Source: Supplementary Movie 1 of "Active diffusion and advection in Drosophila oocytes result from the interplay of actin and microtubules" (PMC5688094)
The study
The authors film living Drosophila egg chambers, dissected into halocarbon oil, around stage 9 of oogenesis. They use image analysis (differential dynamic microscopy and particle image velocimetry) to measure how material moves inside the oocyte, in normal cells and after changes to the cytoskeleton or energy supply.

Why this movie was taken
It is the control recording, with two kinds of structure imaged at the same time in the same cell. Left panel (UTRN.GFP, shown in white): confocal image of the actin-binding domain of human Utrophin fused to GFP, expressed under the sqh promoter; it binds F-actin but not actin monomers. Right panel (DIC): transmitted-light image of the same field, showing unlabelled vesicles. A single plane from the middle of the oocyte. The printed clock runs from 0 to 509.6 s over 50 frames, about 10.4 s apart (the movie legend says 10.2 s). No scale bar.

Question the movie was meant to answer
How, if at all, do cytoplasmic F-actin and vesicles move in a control oocyte, and does any motion differ between the two or between regions of the cell?

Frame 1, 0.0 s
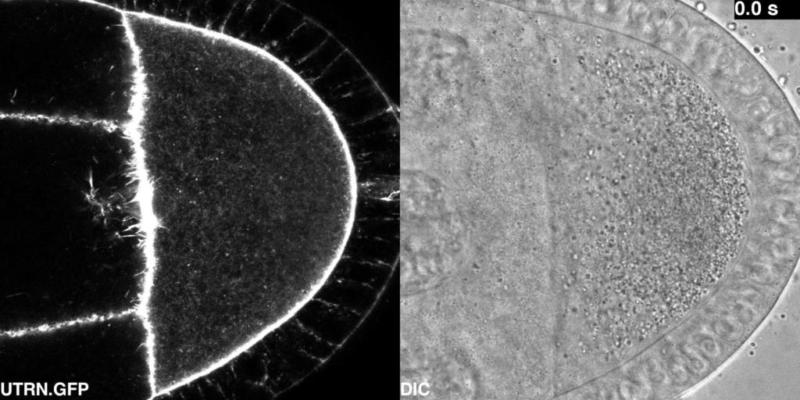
The oocyte fills the posterior end of this egg chamber. Nurse cells lie anterior to it, supplying cytoplasm through ring canals, and a columnar follicular epithelium wraps around it. From other work, a stage 9 oocyte contains microtubules that are densest toward the anterior and lateral cortex. Kinesin-1 walking along them drags cytoplasm into slow, disordered streaming, while an actin mesh built by Cappuccino and Spire restrains the flow. That mixing and transport help localise determinants such as oskar mRNA.

Here Utrophin-GFP marks a continuous cortical F-actin shell, thickest and spikiest at the nurse cell border, where filament bundles project mostly into the nurse cell. The oocyte interior carries a diffuse, finely textured signal with scattered puncta, well above the nearly dark nurse cell cytoplasm, consistent with a mesh throughout the ooplasm, though some of this haze could be unbound probe. The unlabelled vesicles, probably largely yolk and other endocytic or storage organelles, crowd the posterior and lateral ooplasm and thin out anteriorly, so the cytoplasm is already regionally organised.

One frame cannot reveal motion. The recording will test whether filaments and vesicles are carried together, as a shared flow predicts, or whether vesicles also move independently on motors, and whether this differs between regions.

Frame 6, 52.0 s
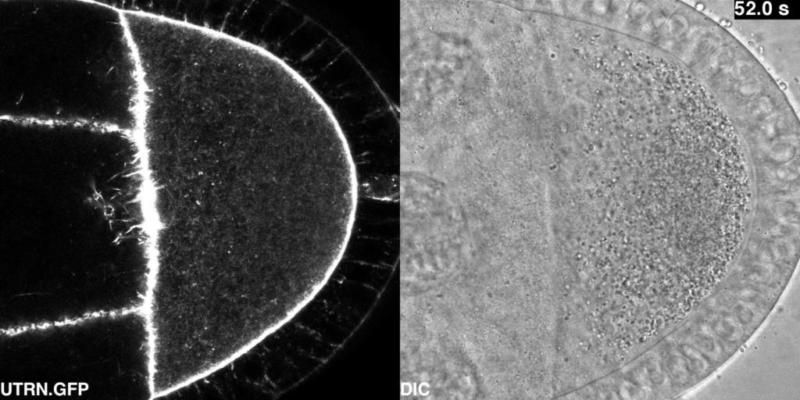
The ooplasm is streaming slowly, and it carries actin and vesicles together. Over these first 52 s, local displacements of the Utrophin-GFP texture and of the unlabelled vesicles agree in direction at the same places, as expected if one fluid flow moves both. In the anterior ooplasm on one flank, both components head toward that lateral side; in the posterior crowd, both move only about half as far per 10 s. The fine texture is not replaced at once: patches of it stay recognisable for two or three frames when their drift is followed, then fade through turnover, mixing or leaving the plane.

The posterior cortex holds almost still, but the nurse cell border bulges slightly into the oocyte, by about 1 to 2% of oocyte length. Pressure or tension could do this, as could a small focal drift.

The vesicles remain concentrated posteriorly, so a minute of flow stirs them without evening them out.

In the nurse cell, a star-like actin cluster has been present from the start. Beside it, on the oocyte side, a small F-actin ring becomes distinct by about 42 s; it may be actin assembling around an organelle, or bundles reorienting into focus. A short spike also appears on the ooplasmic side of the thick border patch.

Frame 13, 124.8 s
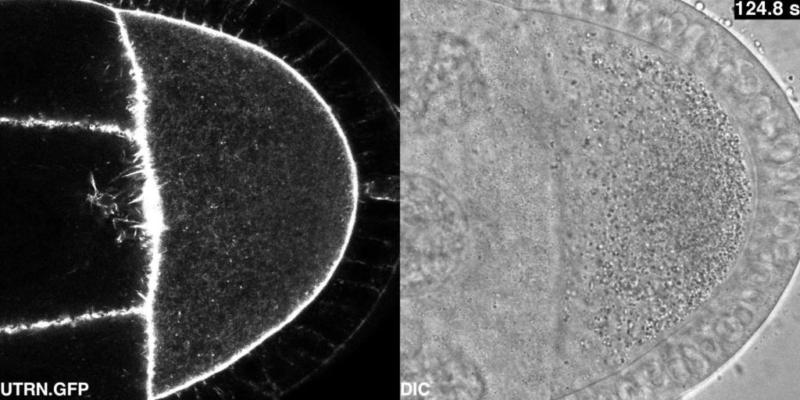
Streaming continues with the same organisation. Actin and vesicles in the anterior ooplasm of one flank still travel together toward that lateral side, at roughly 2% of oocyte length per minute, while the posterior crowd barely drifts. A heading kept for this long is local flow rather than random jostling, and vesicles exchange neighbours within it. The sparse anterior zone nevertheless remains after two minutes, so slow flow has mixed locally without erasing the gradient.

One bright F-actin punctum in the anterior-central ooplasm can be followed from about 42 s to the end of this interval. It creeps posteriorly by roughly 7% of oocyte length, changes shape and dims as fainter neighbours come and go. It is probably a denser actin clump or an actin-coated organelle. Vesicles close to it show no matching posterior drift, so it may be moved by a motor or by filament growth rather than by the shared flow alone.

In the nurse cell, the small actin ring loses its open centre by about 83 s and breaks into small clumps, through remodelling, rotation or a focal shift. The star-like cluster beside it, with its upright bundle, was already there and persists, so the ring was the transient arrangement.

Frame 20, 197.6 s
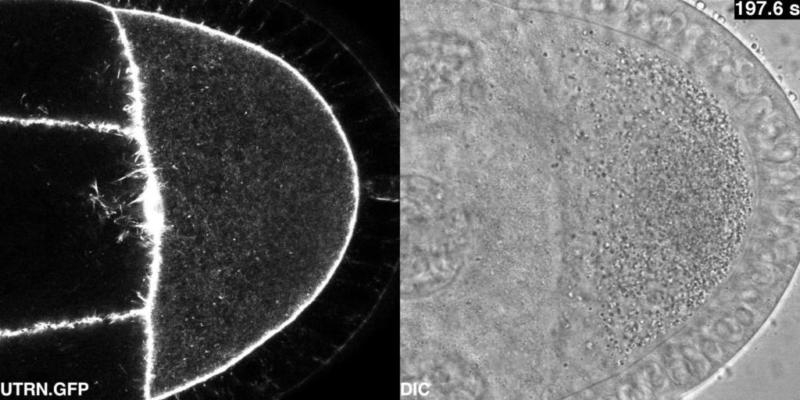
The ooplasm keeps streaming with no change in overall speed. In the anterior of one flank, actin and vesicles still drift together toward that lateral side, and near the opposite flank both move posteriorly along the cell, while the posterior crowd stays slow. This is a set of local currents rather than one rotation of the whole cell. The sparse anterior zone survives more than three minutes of it. One bright punctum just inside the nurse cell border stays nearly in place from about 166 to 198 s; it may be tethered there, or lie between currents.

The border is not rigid. Its middle has bulged a few per cent of oocyte length into the ooplasm since the start, while its lateral end on one flank has moved anteriorly, through deformation of the chamber or a slow focal drift.

Across the border, the star-like actin cluster keeps its position and general shape, upright bundle included. Nearby, a thin bundle bends into a loop by about 146 s and is gone by 166 s, through remodelling or by leaving the plane. In the lateral nurse cell, a curved filament brightens beside the membrane by about 187 s. Nurse cell bundles are therefore long-lived overall but locally flexible.

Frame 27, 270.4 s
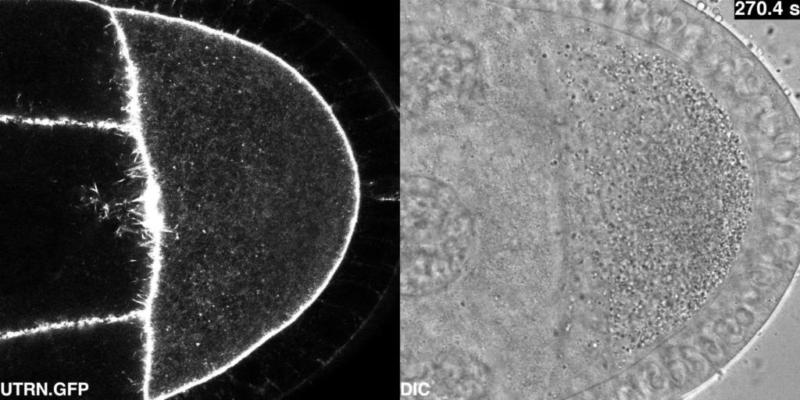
The oocyte's streaming is rearranging in direction while its speed stays the same. The lateral current in the anterior of one flank weakens, and on the opposite flank actin and vesicles together now turn from the side toward the centre of the cell. Disordered flow of this kind is expected while the mesh restrains kinesin-driven movement and microtubules remain unaligned. The posterior crowd still moves least, and the vesicle gradient survives.

Boundary actin is also active on the ooplasmic side. Beside the thickest patch of the nurse cell border, a short Utrophin-GFP spike lengthens, reaching furthest at about 250 to 260 s, with bright puncta just beyond its tip. This probably reflects bundle growth or bending, though a slight focal shift could also bring it into view.

In the anterior ooplasm, some of the texture resolves into short, curved threads, clearest at about 260 s, which favours real filaments contributing to the haze rather than unbound probe alone.

The star-like cluster persists, its branches shifting while its position holds. In the lateral nurse cell, loose filaments close to the border fade, whereas the curved filament beside the membrane is joined by a second and both remain visible, though weaker, at 270 s.

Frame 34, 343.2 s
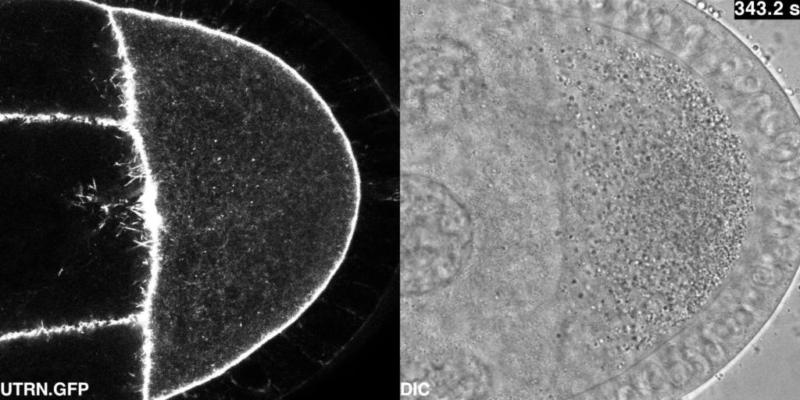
The oocyte's currents shift while stirring goes on at the same pace. In the anterior of one flank, the lateral drift that had carried actin and vesicles for nearly five minutes almost stops, while on the opposite flank both components keep moving toward the centre of the cell. Actin and vesicles change course together, which supports a shared flow, and the posterior crowd stays slowest.

On the ooplasmic side of the anterior border, the longer spike and the puncta beyond its tip are still visible around 291 to 302 s but are largely gone by 312 to 322 s, leaving only a short stub. It shortened, bent away or left the plane.

In the nurse cell, the star-like cluster's core holds its position while one branch becomes longer and clearer from about 312 s. A short isolated filament, appearing deeper in the cytoplasm at 291 s, creeps slowly toward the oocyte up to 343 s, so that cytoplasm is moving gently or the filament is being pulled.

Vesicles look somewhat more numerous in the anterior fringe by 343 s, perhaps through anterior mixing, but the nurse cell nucleus also sharpens, so a focal shift could contribute. The densest crowd remains posterior.

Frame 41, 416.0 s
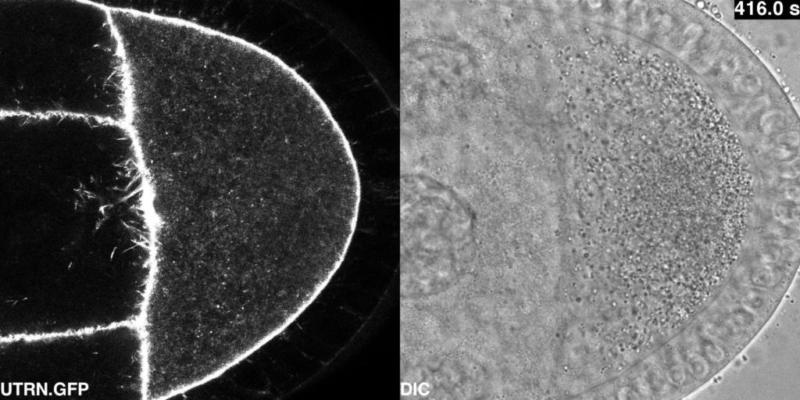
The oocyte's flow has reversed locally without changing speed. In the anterior of one flank, actin now moves away from the lateral side, the opposite of its course in the first minutes, and vesicles begin to follow more weakly. A reversing current is what disordered microtubules and motors would give, rather than a fixed circulation. The posterior crowd remains slowest and the vesicle gradient is intact.

In the adjoining nurse cell, a straight F-actin bundle becomes prominent between the border and the star-like cluster between about 374 and 395 s and persists to 416 s. The cluster's core stays put, so the bundle probably lengthened, thickened or rotated into the plane; if it connects the two, it could help anchor the cluster.

Deeper in, the short isolated filament keeps creeping toward the oocyte, although the border itself edges the other way. It lies near the nuclear margin, which also shifts slightly toward the oocyte and becomes more angular facing the cluster by 395 s. Nucleus and nearby cytoplasm may be moving together, although a focal change could alter the nuclear outline.

Short actin threads reappear in the anterior ooplasm around 354 to 374 s.

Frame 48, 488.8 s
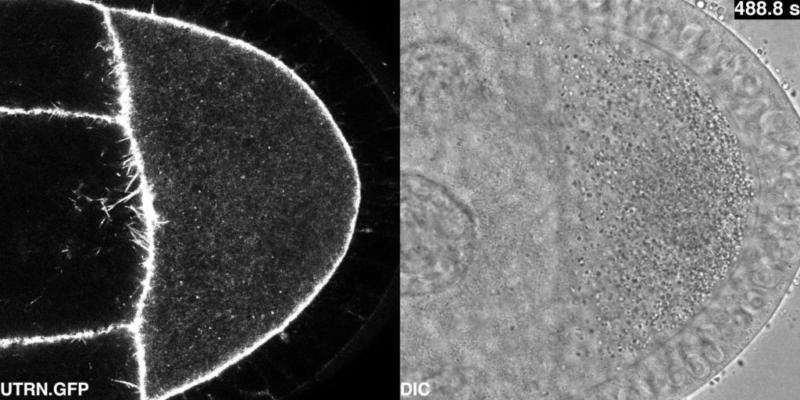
The oocyte stays in local, shared stirring. In the anterior of one flank, vesicles now move with the actin away from the lateral side, completing the reversal there, while the centreward current on the opposite flank slackens. The posterior crowd is again slower than the anterior ooplasm, and vesicles remain densest posteriorly after eight minutes. From other work, microtubules grade from dense anteriorly to sparse posteriorly (PMC2034408), so weaker driving could explain the slower posterior; crowding is an alternative.

Beside the thickest patch of the anterior border, a short Utrophin-GFP spike is visible from about 426 s and longer by 489 s, near where an earlier spike came and went. This supports a border site that repeatedly builds or reorients bundles, although small focal shifts could still expose them.

In the nurse cell, the straight bundle stays aligned between border and star-like cluster for over 70 s, strengthening the idea of a mechanical link. Farther in, the filament that had crept toward the oocyte is lost from view after about 426 s. A small pair becomes distinct near its position from 437 s and barely moves, while another filament, closer to the border, dims by about 458 s and returns almost in place by 478 s, as bobbing through the plane would do.

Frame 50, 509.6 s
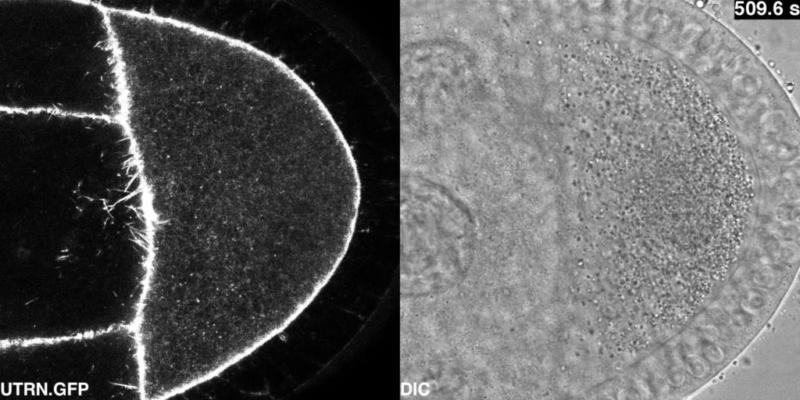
The oocyte ends the recording still streaming locally, with no sign of stopping. Actin and vesicle displacements still agree, and both remain larger anteriorly than posteriorly. In the anterolateral ooplasm, Utrophin-GFP resolves into faint, short, curved threads at about 499 s; by 510 s that pattern has changed, although a few short threads remain nearby. This again supports filaments within the haze, but a 10 s interval is too long to tell whether individual threads were carried away, disassembled or left the plane.

The ooplasmic spike and the straight nurse cell bundle with its star-like cluster all hold position, so the interior rearranges faster than this border actin. The nurse cell filament pair brightens, then dims, almost in place, so its change is not clear transport.

Vesicles exchange neighbours while remaining densest posteriorly. Over 8.5 min, stirring has therefore coexisted with stable regional organisation, probably because flow is slow, weakest where vesicles are densest, and changes direction, although retention or replenishment of vesicles posteriorly could add to it.

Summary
From other work, kinesin-1 on microtubules drives slow streaming in the stage 9 oocyte while a Cappuccino- and Spire-dependent actin mesh restrains it (PMC2034408, PMC2585615). Here the ooplasm streams at a steady pace from 0 to 509.6 s, carrying internal F-actin and vesicles together. Currents are local and change direction: in the anterior of one flank both components head toward the lateral side for the first four to five minutes, nearly stop around 270 to 343 s, then move back from it. The Utrophin-GFP texture stays recognisable for about 20 to 30 s when its drift is followed, resolving briefly into short threads around 260, 354 to 374 and, faintly, 499 s. Vesicles stay densest posteriorly, although the anterior fringe looks somewhat more populated around 290 to 350 s.

Boundary actin changes more slowly. A spike beside the thick border patch lengthens into the ooplasm by 250 to 260 s, shrinks to a stub by about 322 s and lengthens again from 426 s. In the nurse cell, a star-like cluster is present throughout; a small ring beside it is clear from about 42 s and loses its centre by 83 s; and a straight bundle lies between cluster and border from about 374 to 395 s. The border's middle bulges into the oocyte until about 200 s and then returns, while its lateral end on one flank moves steadily anteriorly, by about 10% of oocyte length. Growth, deformation or focal drift could explain this.

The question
Both components move, and they largely move together. After removing whole-cell drift, 10 s displacements of actin and vesicles in the same place correlate at about 0.5 to 0.6, against zero when places are shuffled, and their time-averaged flow maps correlate at about 0.9. The two share one flow. Vesicle displacements keep their local direction for over 100 s, which random motion would not give.

Speed differs by region. Vesicles move about 1.6% of oocyte length per minute anteriorly and 0.8% posteriorly, and the motion common to both components falls by about half or more. This matches the known anterior-to-posterior microtubule gradient, but one movie cannot exclude crowding; in the companion recording without microtubules, shared motion is less than half as large and vesicle direction hardly persists, yet it too is slower posteriorly. In the ATP-depleted recording there is almost no shared local motion apart from cell deformation.

The movie does not settle whether the two differ in speed beyond the shared flow. Actin displacements look larger, but its fainter, changing texture adds error. Filament turnover and movement out of the plane also remain unseparated at 10 s intervals.

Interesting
First, the shared current in the anterior of one flank reverses during the movie (lateral until about 270 s, opposite by about 374 s) without a change in overall speed. It could reflect microtubules being rearranged by the flow they drive. The reversal is clear in actin and later in vesicles; the cause is a guess. Imaging labelled microtubules alongside vesicles would test it.

Second, the nurse cell's star-like cluster lasts from 0 s to the end and gains an aligned bundle toward the border, while spikes on the ooplasmic side come and go beside the same thick patch (one at its other edge from about 42 s, then 250 to 300 and 426 to 509 s). Actin baskets with asymmetric bundles are known at nurse cell to oocyte ring canals (PMC12915960), so this patch may be a ring canal. Confidence is low to moderate, because focus shifts could expose spikes. Fast z-stacks with a ring canal marker would help, and cutting the bundle by laser would test for tension.

Third, the central nurse cell narrows slightly until about 125 s, then widens by roughly an eighth by 509.6 s as its lateral membranes spread apart. Changing pressure or tension could cause this, but the sharper nucleus and fading follicle cell actin make focal drift a strong alternative. Volume imaging with a membrane marker would distinguish them.

